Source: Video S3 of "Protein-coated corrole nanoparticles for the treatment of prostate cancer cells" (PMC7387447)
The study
The authors make nanoparticles of a corrole coated with human serum albumin (HSA), add them to cultured human prostate cancer cells (DU-145), and examine uptake and effects on the cells. They compare a gallium corrole, (2)Ga, with its metal-free form, (2)H3.

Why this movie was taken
It belongs to the calcium experiments and tests the metal-free (2)H3/HSA nanoparticles. Live DU-145 cells were loaded with the calcium indicator Fluo-8 AM (4 µM, 30 min; brighter when intracellular calcium rises) and washed; nanoparticles were added at the start of imaging. The text cites 20 µM for these movies; whether this file is that dose is not certain. Single greyscale panel, presumably the Fluo-8 (FITC filter) channel, widefield, ×20 objective. The printed clock runs from 00:00 to 10:00, read as minutes and seconds; 21 frames, so about 30 s apart. No scale bar is visible in the frames shown.

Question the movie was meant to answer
Does intracellular calcium change in the cells over the 10 min after the metal-free nanoparticles are added, and if so when and in which cells?

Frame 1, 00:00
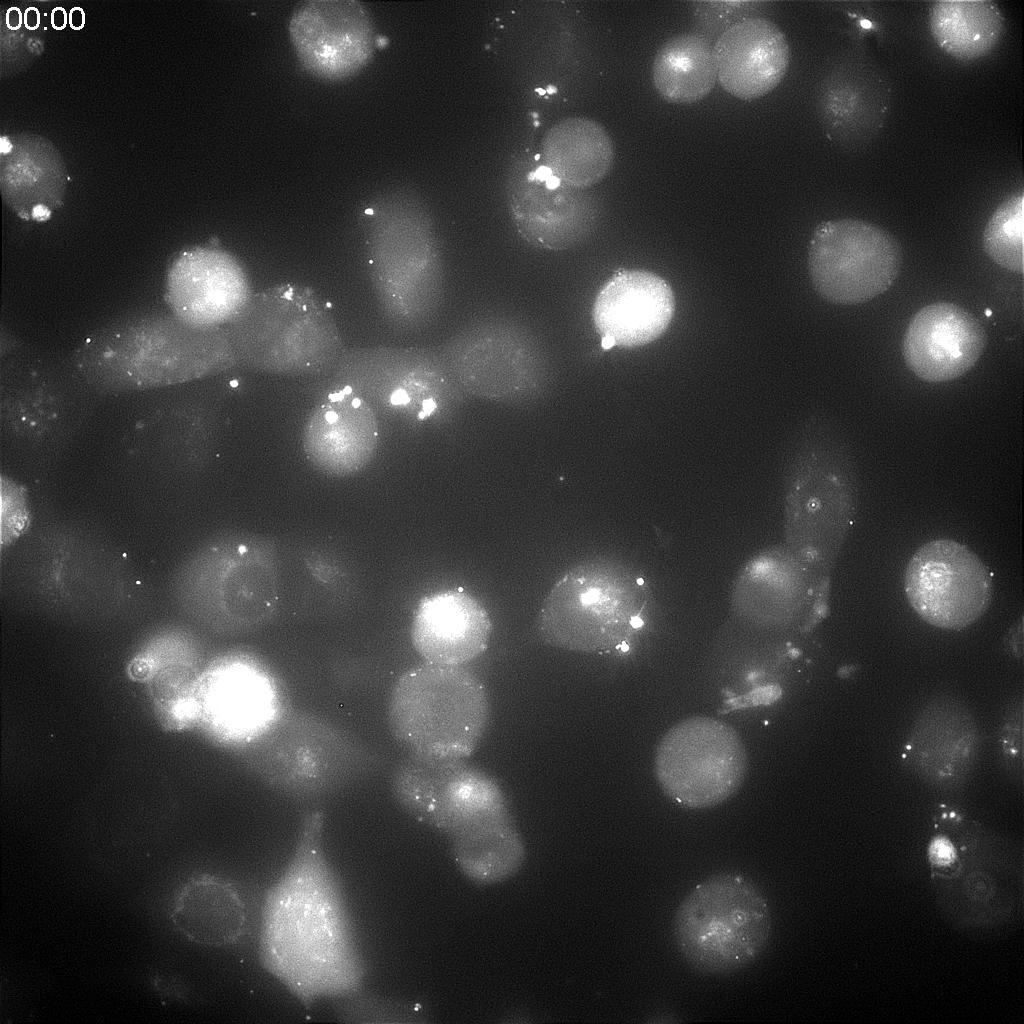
These DU-145 prostate cancer cells normally hold cytosolic calcium near 100 nM, roughly ten-thousand-fold below the medium, by pumping it out across the plasma membrane and into the endoplasmic reticulum, with mitochondria as an additional buffer. Esterases inside each cell cleave Fluo-8 AM and trap the dye, which brightens as it binds calcium. The experiment asks whether albumin-coated, metal-free corrole particles disturb this balance, by calcium entry, store release or membrane damage. Entry or store release could act within seconds to minutes; effects requiring endocytosis would probably come later.

At time zero the population is already uneven. A few spread or tapered cells remain, but many are rounded, which could mean weak attachment, division or stress. Rounded cells tend to be brighter, partly because widefield collects light through their greater thickness, and dye loading also varies, so brightness does not rank calcium between cells. Several are saturated and could hide a further rise. Intense puncta and perinuclear patches probably include dye trapped in organelles, though surface debris or particle clumps are possible. One dim cell shows little more than a speckled ring, perhaps having lost or poorly retained dye. With no pre-addition frame, each cell's later change must be judged against this one.

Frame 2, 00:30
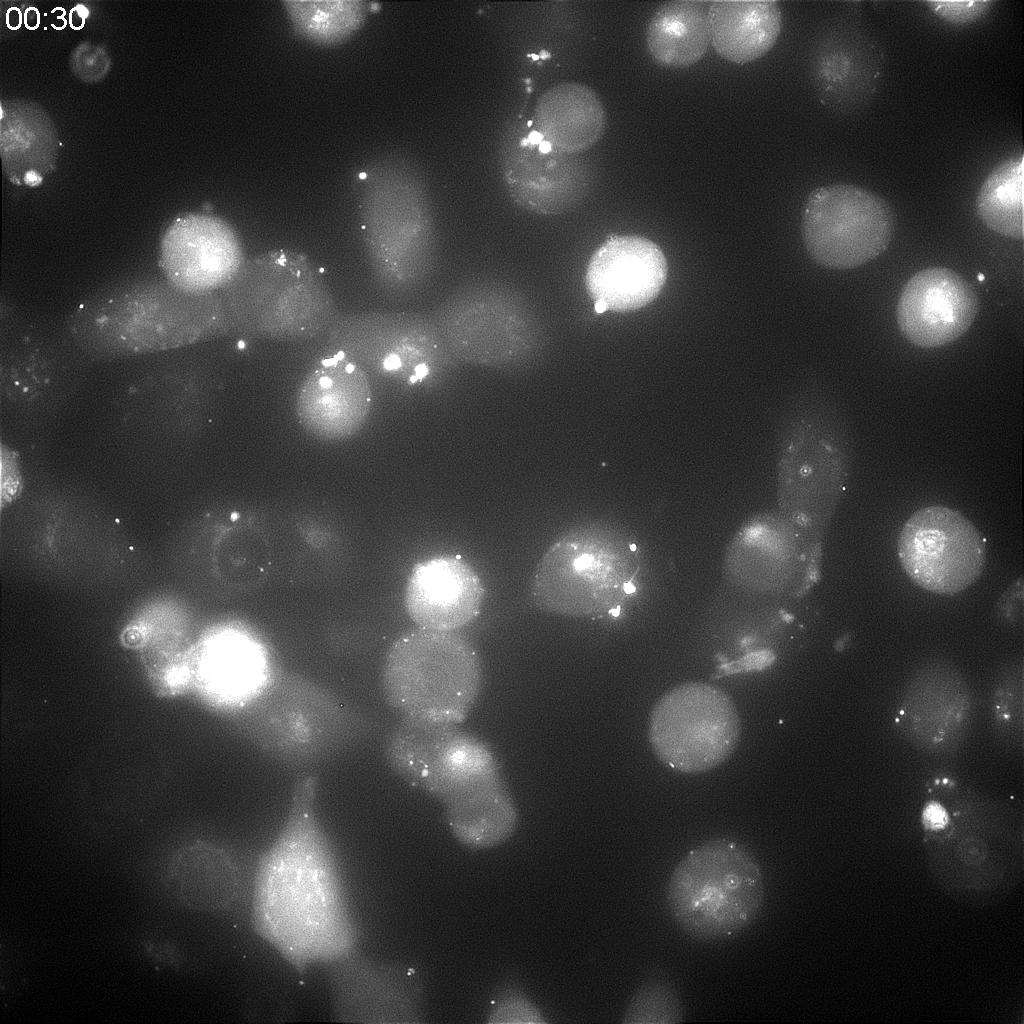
Most DU-145 cells are holding their calcium balance through the first half minute. Rounded and tapered cells alike keep nearly the same Fluo-8 brightness, and no rise spreads through the population. This argues against a large, synchronized calcium entry or store release on first contact with the particles, although brief spikes between frames and rises in saturated cells would be missed. The whole field shifts together, so the cells are not migrating.

One dim, spread cell left of centre, just above the brightest rounded cell, does change. Its diffuse signal falls sharply, leaving mainly a thin rim around what is probably the nucleus. Its neighbours do not fade with it, so bleaching is unlikely, and its rim and puncta stay as sharp as before, so refocusing is unlikely too. Two explanations remain: its calcium may have been raised at time zero and has now been pumped down, or its membrane has become leaky and soluble dye has escaped while dye trapped in organelles stays. A single fall cannot separate them.

The speckled-ring cell beside the tapered cell does not follow the same course. Its ring fades while its interior holds its faint glow, which fits a small focus change better than dye loss.

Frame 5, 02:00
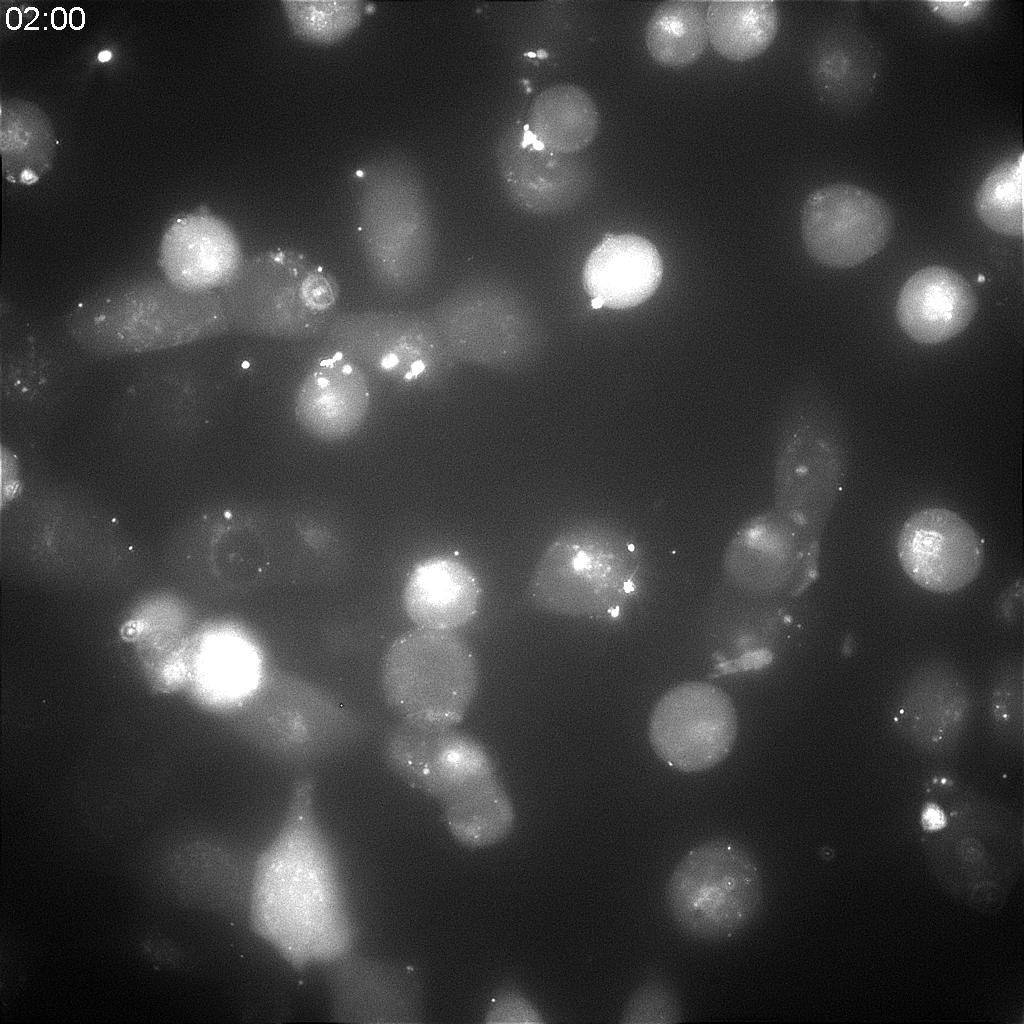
Calcium handling in most DU-145 cells remains steady to two minutes. Fluo-8 brightness barely changes in rounded or spread cells, with no wave between touching neighbours, so there is no sign of a large, sustained calcium entry or store release so far. Small rises, spikes between frames and changes in saturated cells could still be missed.

The dim cell left of centre keeps its thin rim, sharp puncta and faint cytoplasm without losing more signal. Its fall was therefore a single step completed by 00:30, as expected if calcium dropped to rest, or if a leak ran its course quickly. In the dim cell beside the large tapered cell, the last of the ring dissolves into a diffuse glow that rises no more than the space around it. Puncta in the tapered cell soften too, so focus is the likelier cause and a calcium rise is not supported.

A small ringed body crosses from the upper left to the dim cell beside a bright rounded one, covering less distance in each interval. That decelerating course suggests a particle or cell fragment settling out of the fluid. Its arrival over that cell is neither proof of uptake nor a calcium response.

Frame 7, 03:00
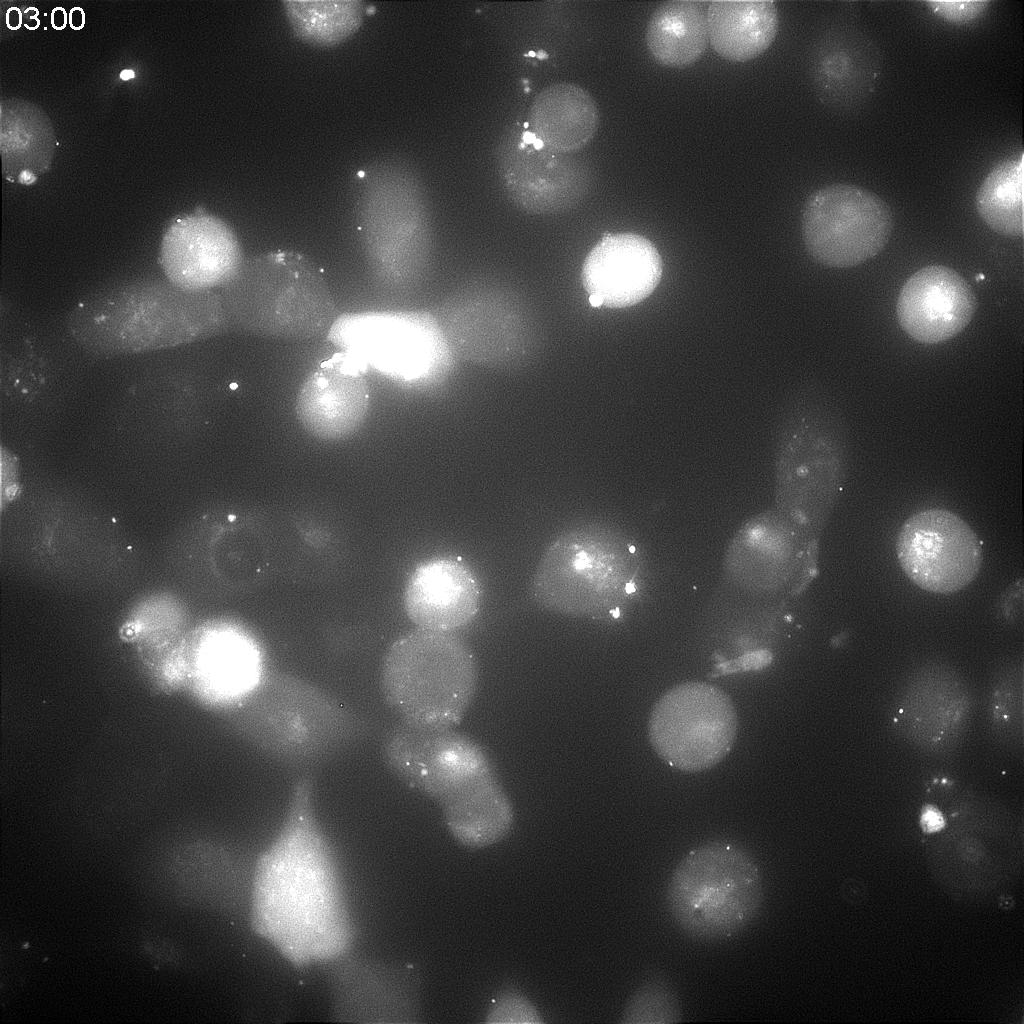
One DU-145 cell's cytosolic calcium surges between 02:30 and 03:00. The dim, flat cell touching the rounded cell with clustered puncta saturates with Fluo-8 signal throughout its existing outline. Its earlier dimness therefore reflected low calcium rather than missing dye. Such a rise needs a large calcium influx, massive store release, or both. Membrane damage is plausible, but the cell has retained its dye so far: a later fall below its starting brightness would favour leakage, a return to it a transient.

The touching neighbours gain only a little brightness, no more than glare could give, so calcium is not visibly passing between cells. Far away, the large tapered cell begins a slow rise of its own at 02:30, several times larger than the slight brightening of the medium. Most other cells stay steady, arguing for local or cell-specific triggers.

The drifting ringed body reached the flat cell's edge at 02:30. At 03:00 a bright patch on its path lies between the flat cell and its rounded neighbour, so it probably slid along this contact as the cell flared. Touch could have opened channels or torn the membrane, but large puncta already lay on this cell, and one coincidence cannot show cause.

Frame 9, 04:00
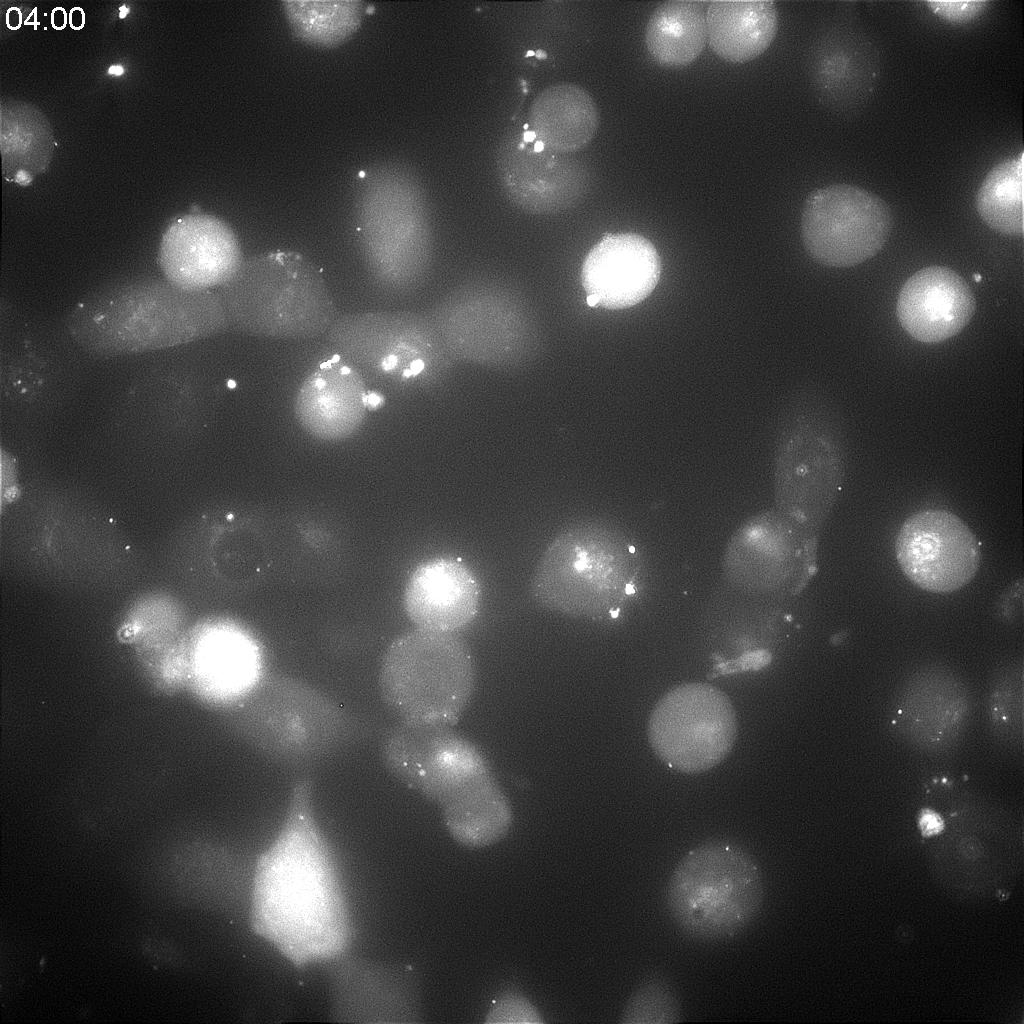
The DU-145 cell that flared at 03:00 has cleared its calcium: by 03:30 its Fluo-8 signal is back near its earlier dim level, and it stays there at 04:00. This was a transient lasting less than a minute. The cell keeps its outline and an even cytoplasmic glow, so most dye stayed inside and lasting membrane rupture is unlikely. Channels that opened briefly would fit; so would a small membrane tear, since calcium entering through a wound triggers resealing within about 30 seconds in other cells [PMC4814109]. Pumps in the ER and plasma membrane, probably helped by mitochondria, would then restore the low level.

The touching neighbours never follow. The large tapered cell, by contrast, keeps brightening, with its centre now starting to saturate, so its calcium is probably climbing on a separate and slower course. The elongated cell just above the flat cell looks slightly brighter, but its edge also sharpens, so refocusing is as likely as a calcium rise.

The ringed body reappears at 03:30 as a bright clump on the adjoining rounded cell, in line with its earlier path, and slides around that cell's edge by 04:00. It is therefore probably loosely attached debris or an aggregate, not an organelle. It passed the flat cell just as that cell flared, so contact remains a possible but unproven trigger.

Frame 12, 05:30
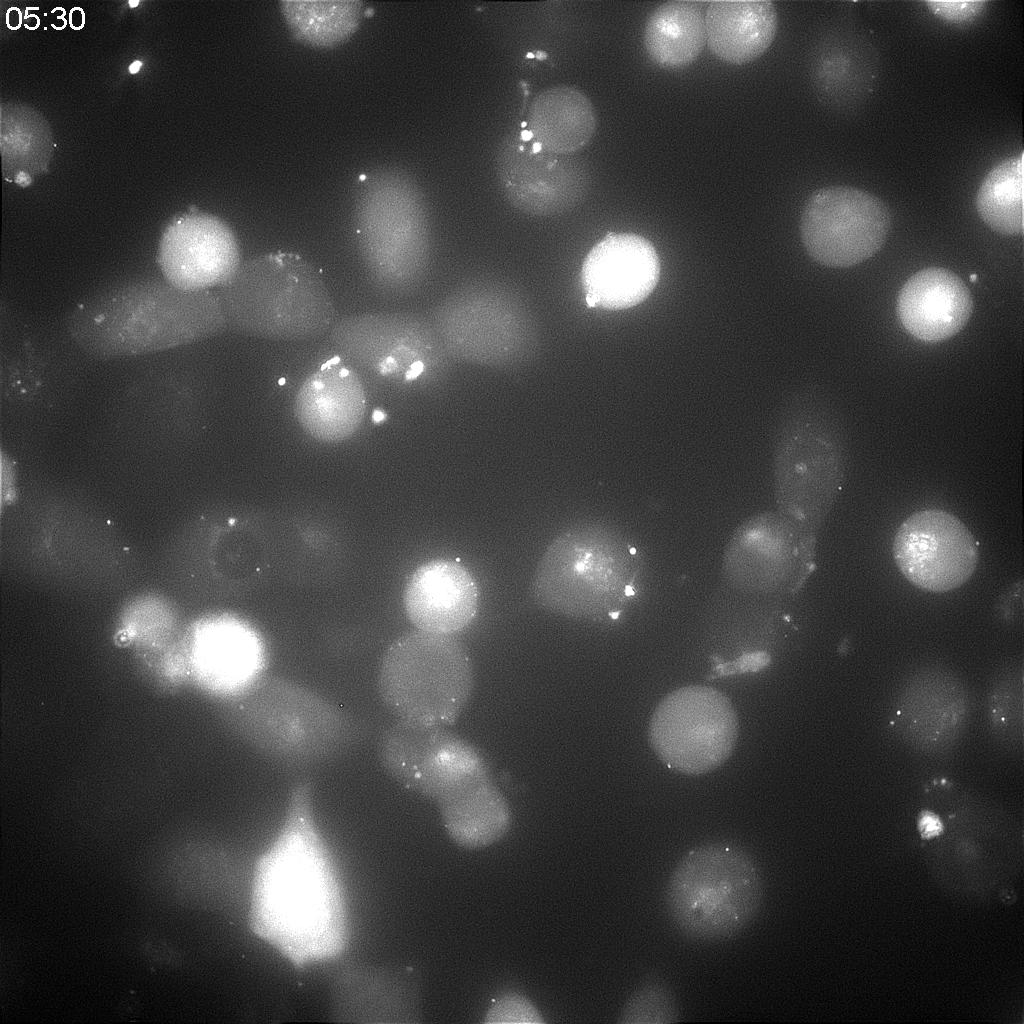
The large tapered DU-145 cell keeps letting calcium build up. Its Fluo-8 signal, rising since 02:30, climbs faster from 04:00 to 05:30, until about two thirds of its central body is saturated; its base and narrow end are still graded and also brightening. Its shape and the sharpness of its edge barely change and most other cells hold steady, so spreading, refocusing or brighter illumination are poor explanations. Calcium probably enters or leaks from stores slightly faster than pumps can remove it, unlike the abrupt transient at 03:00. Partial pump failure would look similar. The cell keeps its dye, which argues against gross membrane rupture, but saturation hides the true size of the rise.

The cell that flared earlier stays dim with no second transient in these frames, supporting recovery. The bright clump beside its rounded neighbour has separated from that cell without a visible calcium response there, confirming loose attachment. This is probably the same body that passed the flat cell at its flare, so mere contact is not a sufficient trigger.

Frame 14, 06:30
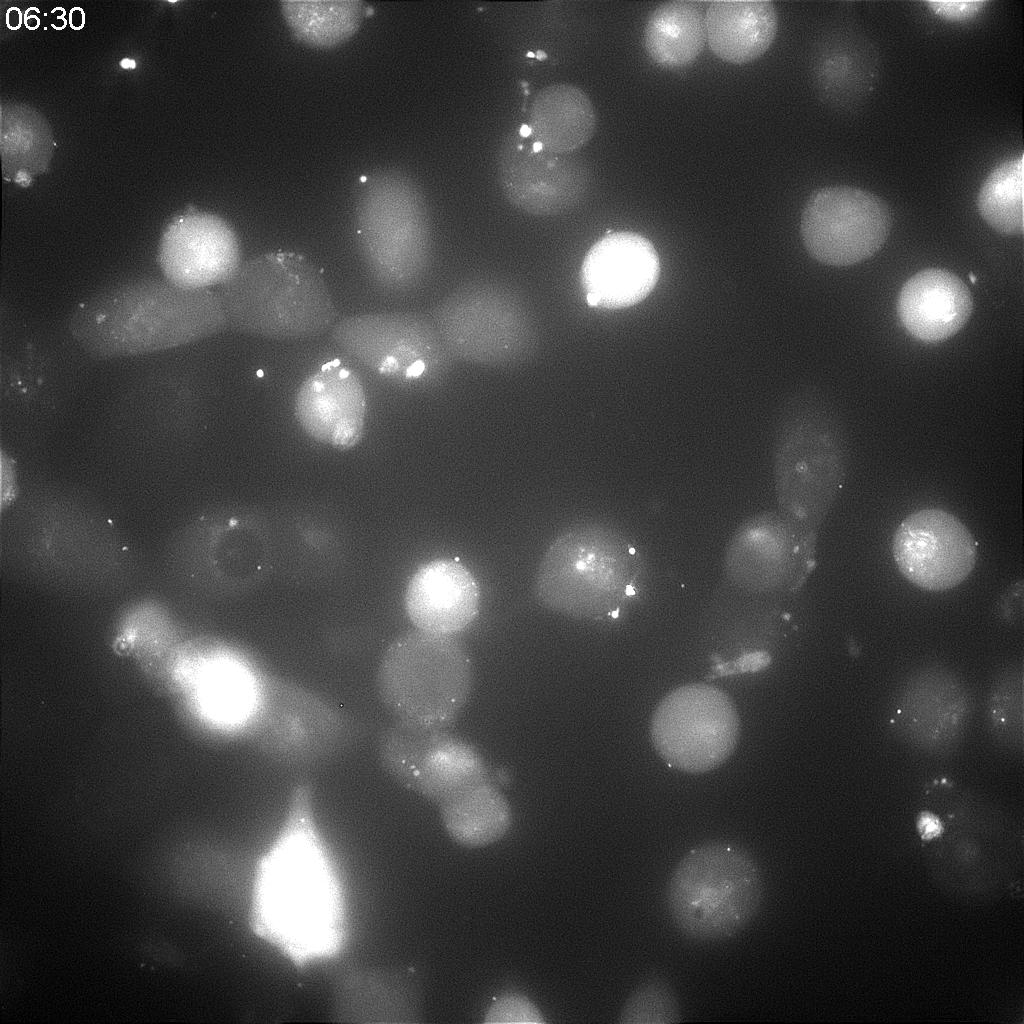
The brightest rounded DU-145 cell, in the cluster above the tapered cell, is losing its hold on its position. It shifts mostly by 06:00 and a little more by 06:30, toward the spread cell below, and its crisp edge blurs. Its neighbours stay nearly in place and other cells remain sharp, so it probably rolled or partly lifted out of focus on weak adhesions. The wider glow is therefore weak evidence for a calcium rise or dye leakage, and saturation hides any modest change inside. Brightening of the small body beside it is probably mostly overlap and glare.

The tapered cell is still gaining calcium: saturation spreads from two thirds to about nine tenths of its central body, and the base and narrow end that are not yet clipped brighten clearly. Entry or leak probably still exceeds removal, unlike the earlier brief transient, and dye is retained.

The clump that had separated from the rounded cell is back on its edge at 06:00 and moves around it by 06:30. That cell's Fluo-8 signal stays steady, so surface contact again causes no visible calcium response, and uptake is not shown. Most other cells hold steady.

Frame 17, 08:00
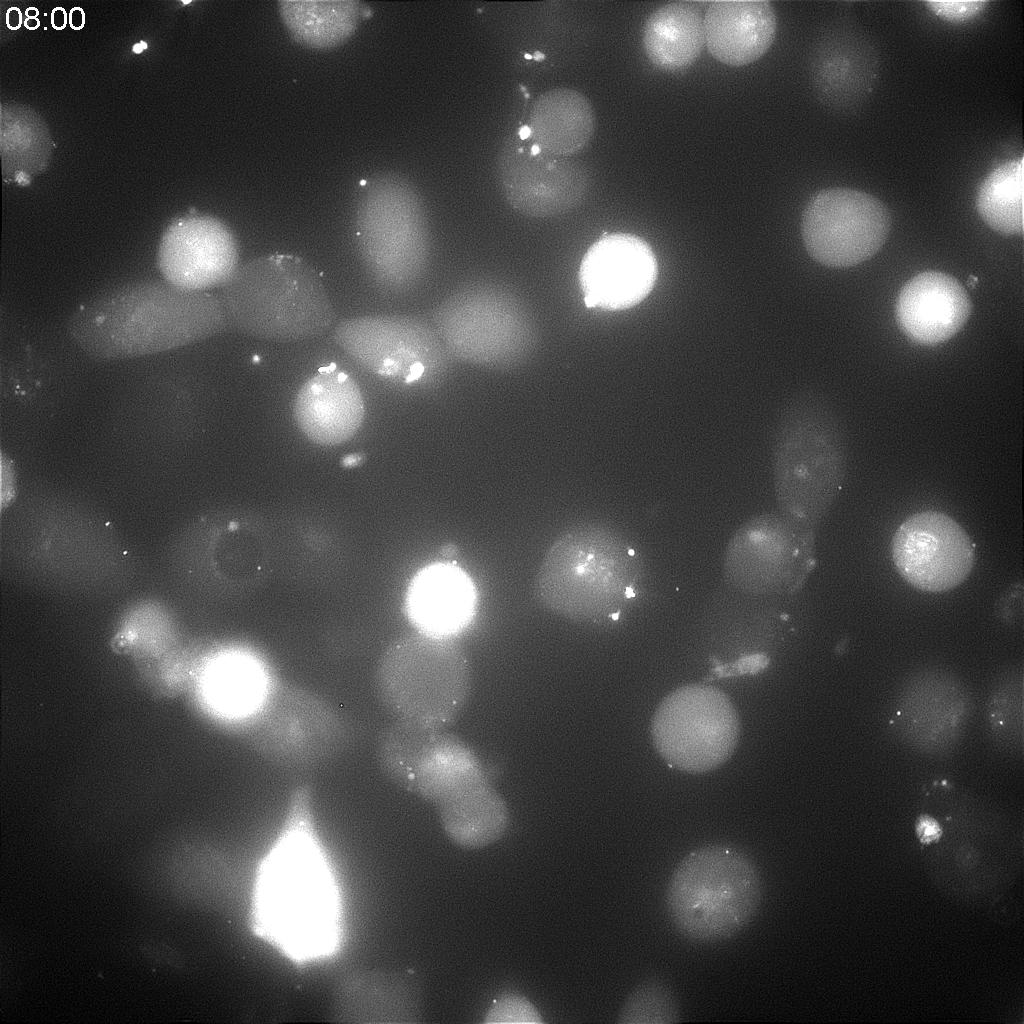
A second DU-145 cell now abruptly raises its calcium. The rounded cell above a dim, spread neighbour brightens a little from 06:30 to 07:30, then saturates with Fluo-8 signal by 08:00. Its position and outline barely change, so focus cannot explain it; strong calcium entry, store release or both probably can. The small ramp beforehand may be slow entry or release that reached a threshold for regenerative store release. A faint bud appears on its upper edge in the same frame. It could be a bleb, a pre-existing protrusion revealed by the calcium rise, or drifting debris. The touching neighbour stays dim, so this flare remains local. Whether it is transient or sustained is not yet known.

The cell that flared at 03:00 and its right-hand neighbour brighten together, mostly between 07:00 and 07:30, and stay up at 08:00. Refocusing would only redistribute their light, yet the total from each rises, and the neighbour's gain is too large for glare. A modest shared calcium rise is therefore likely, from coupling or a common stimulus.

The tapered cell stays saturated. The displaced rounded cell keeps shifting, and its edge sharpens, supporting rolling on weak adhesions. The clump leaves its rounded host again without a visible calcium response.

